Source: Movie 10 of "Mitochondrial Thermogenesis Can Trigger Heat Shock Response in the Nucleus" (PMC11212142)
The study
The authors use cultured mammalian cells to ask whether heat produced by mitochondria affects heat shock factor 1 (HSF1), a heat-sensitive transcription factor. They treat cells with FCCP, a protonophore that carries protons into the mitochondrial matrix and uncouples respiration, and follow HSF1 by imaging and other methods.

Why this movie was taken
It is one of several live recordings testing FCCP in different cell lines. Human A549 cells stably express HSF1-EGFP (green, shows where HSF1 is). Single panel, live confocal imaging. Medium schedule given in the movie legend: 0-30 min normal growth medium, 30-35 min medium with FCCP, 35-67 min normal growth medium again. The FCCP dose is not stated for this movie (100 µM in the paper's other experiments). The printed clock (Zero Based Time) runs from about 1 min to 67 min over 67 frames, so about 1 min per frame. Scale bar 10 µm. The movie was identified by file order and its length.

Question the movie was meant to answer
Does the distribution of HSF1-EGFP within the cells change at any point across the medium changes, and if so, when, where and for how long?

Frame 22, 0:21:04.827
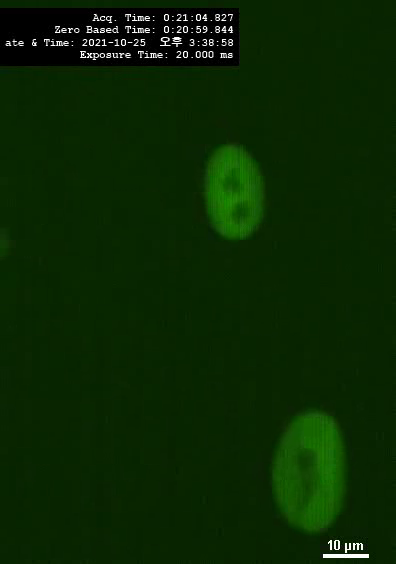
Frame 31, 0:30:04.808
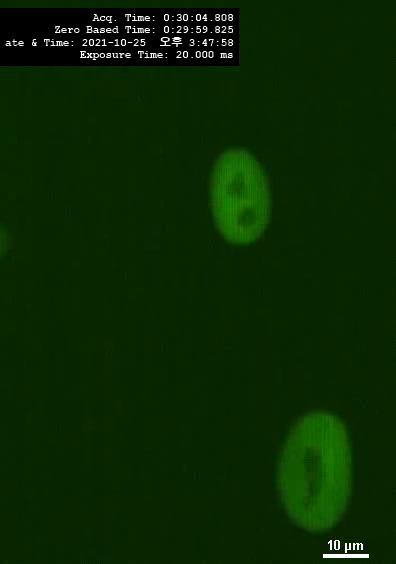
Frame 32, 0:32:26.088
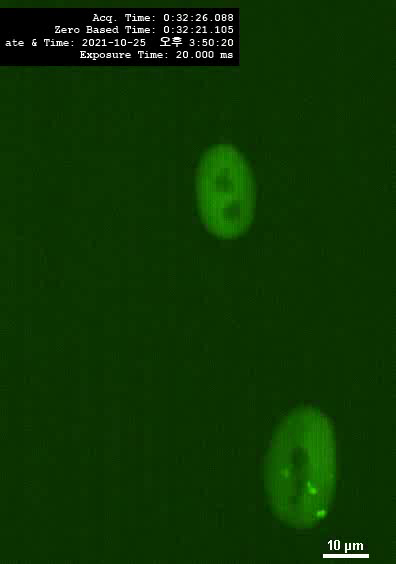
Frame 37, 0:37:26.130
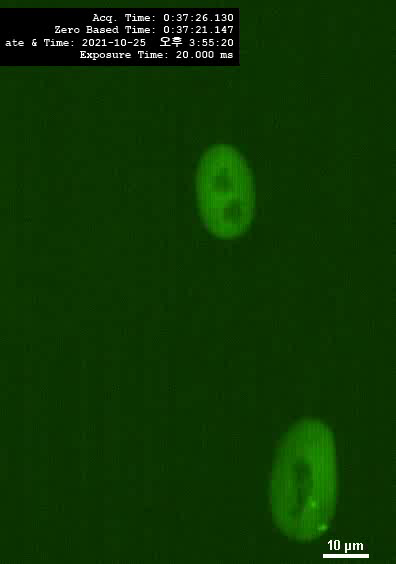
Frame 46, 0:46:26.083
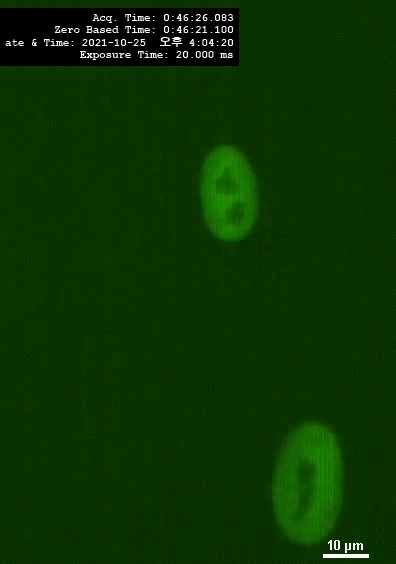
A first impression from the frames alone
HSF1 goes through a complete focus cycle within minutes of a short FCCP pulse and returns to a diffuse pattern with no second wave. Seen: the nucleus is smooth at 30:04 and has bright HSF1-EGFP foci at 32:26. They are stronger at 33:26 and 35:26, remnants at 37:26, nearly gone at 39:26, and absent for the next 28 minutes. Established: HSF1 gathers in nuclear stress bodies in stressed human cells, and bound HSF1 exchanges quickly. Inference: focus retention follows an ongoing stimulus and is too fast to depend on newly made HSP70. Heat would reverse this quickly, but ATP and pH could too, so the speed alone does not identify the cause.

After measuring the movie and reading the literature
Brief FCCP exposure makes HSF1 spots come, go
In one of two filmed lung-cancer cell nuclei, the heat-shock protein HSF1 gathered into three bright spots within about two and a half minutes of the stated addition of the mitochondrial uncoupler FCCP and spread out again within about three minutes of the stated washout, a reversal the paper already reports in another cell line.

HSF1 gathers into nuclear foci in stressed human cells. In this A549 movie one of two nuclei, the lower, is smooth until 30:04. By 32:26, the next frame, it holds three clusters of HSF1-EGFP. They peak at 33-35 min with about 6% of nuclear signal, then fall to 15% of peak at 37:26 and 2% at 38:26, with a faint residue to about 40-42 min and none in any frame from 42 to 67. The first reader's observation is right, for one nucleus.

Global imaging artefacts do not explain it. The neighbouring nucleus keeps its sharpness. In the responding nucleus total signal is kept and diffuse signal rises as the foci fade, so HSF1 appears to return to the nucleoplasm. Against this, only that nucleus slides about 3 µm and shrinks in outline by about 9% during the event, there is one focal plane, and peak pixels are clipped.

Other movies support dependence on the drug. In U2OS (movie 1) foci build in FCCP and are lost over about ten minutes after removal. In two recordings with FCCP left on, U2OS and MCF10A, foci grow and persist for 37-52 min. Under 1% oxygen many foci fade although FCCP remains, while some bright cells carry spots throughout. No movie tests a mock exchange, or A549 kept in FCCP.

The schedule needs care. The Figure S5 legend gives A549 30 min of FCCP, the movie legend 5 min. If the figure legend were right, foci would be dissolving in the drug. Background steps at frames 34 and 36 suggest a second exchange, but a compression refresh at frame 37 blurs that evidence. Better evidence is the panel marked 'After FCCP (30 min)', whose clock appears to read about 34 min. I infer that the figure legend durations for U2OS and A549 are swapped.

The interpretation is partly supported. Dependence on an ongoing stimulus is the best reading. Independence from new HSP70 is plausible from speed only; the authors showed that formation tolerates cycloheximide and puromycin, not that dissolution does. Existing chaperones remain possible, and nothing here separates heat from ATP or pH, as the reader said.

The central result is already in the paper: Fig. 3B,C and the text report rapid appearance and loss in U2OS. Only the A549 time course is unplotted. Its roughly threefold faster loss after a shorter pulse is confounded by cell line and washout, with one nucleus. A pulse-length series in one cell line with mock exchanges would test it.

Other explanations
1. Foci fade while FCCP is still present (S5H legend: 30 min FCCP). For: legend conflict; movie 11 fading in FCCP at 1% O2; no clock gap at 35 min. Against: 2 of 2 normoxic recordings keep foci in FCCP for 37-52 min, though in other cell lines; the S5H panel labelled 'After FCCP (30 min)' carries a clock that appears to read about 34 min (small print), so 30 min cannot be exposure time; background steps at frames 34 and 36. About 13%.
2. Local focus or z movement hides or reveals foci. For: 3 µm drift and 9% area change of only that nucleus, single plane. Against: nucleolar shape remains, diffuse signal rises as foci fall, three sites fade in place, and movie 1 shows the same reversal. About 4%.
3. Medium exchange itself (flow, temperature, fresh medium) makes foci. For: no mock exchange. Against: no foci follow the stated washout here, and in movie 1 they disperse after it. About 3%.
4. Bleaching. Against: nuclear total is kept while foci drop 98% in 3 min. Under 1%.

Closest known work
PMC11212142 (source; opened) is the nearest: same reporter, drug and reversal; differs in U2OS, 30 min exposure and slower loss. Left as new: only the A549 time course in one nucleus.
PMC3704536 (opened by search passages): FCS and FRAP of HSF1-eGFP in heat-shocked human cells; almost full recovery before and after heat shock, slower after it. Supports exchange of HSF1; uses 43 °C heat and, in the passages read, does not measure dissolution after stress removal.
PMC8124827 (abstract only): 2,5-hexanediol inhibits HSF1/SAFB granules; no washout kinetics in the abstract.
PMC12918812 (abstract only): HSF1 condensates under various stresses; FCCP not mentioned in the part shown.
PMC5809143 (abstract only): yeast Hsf1 deactivation needs induced Hsp70; different organism and readout.

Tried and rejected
Field defocus (upper nucleus sharpness unchanged); bleaching (total kept); hidden weak foci in the upper nucleus (none above noise); second wave (none in frames 42-67). Background steps as firm proof of washout: weakened, because frame 37 is a compression refresh. My first multi-movie spot count gave no output and was replaced by checks. Searches on uncouplers and human HSF1 foci returned nothing closer than the source.

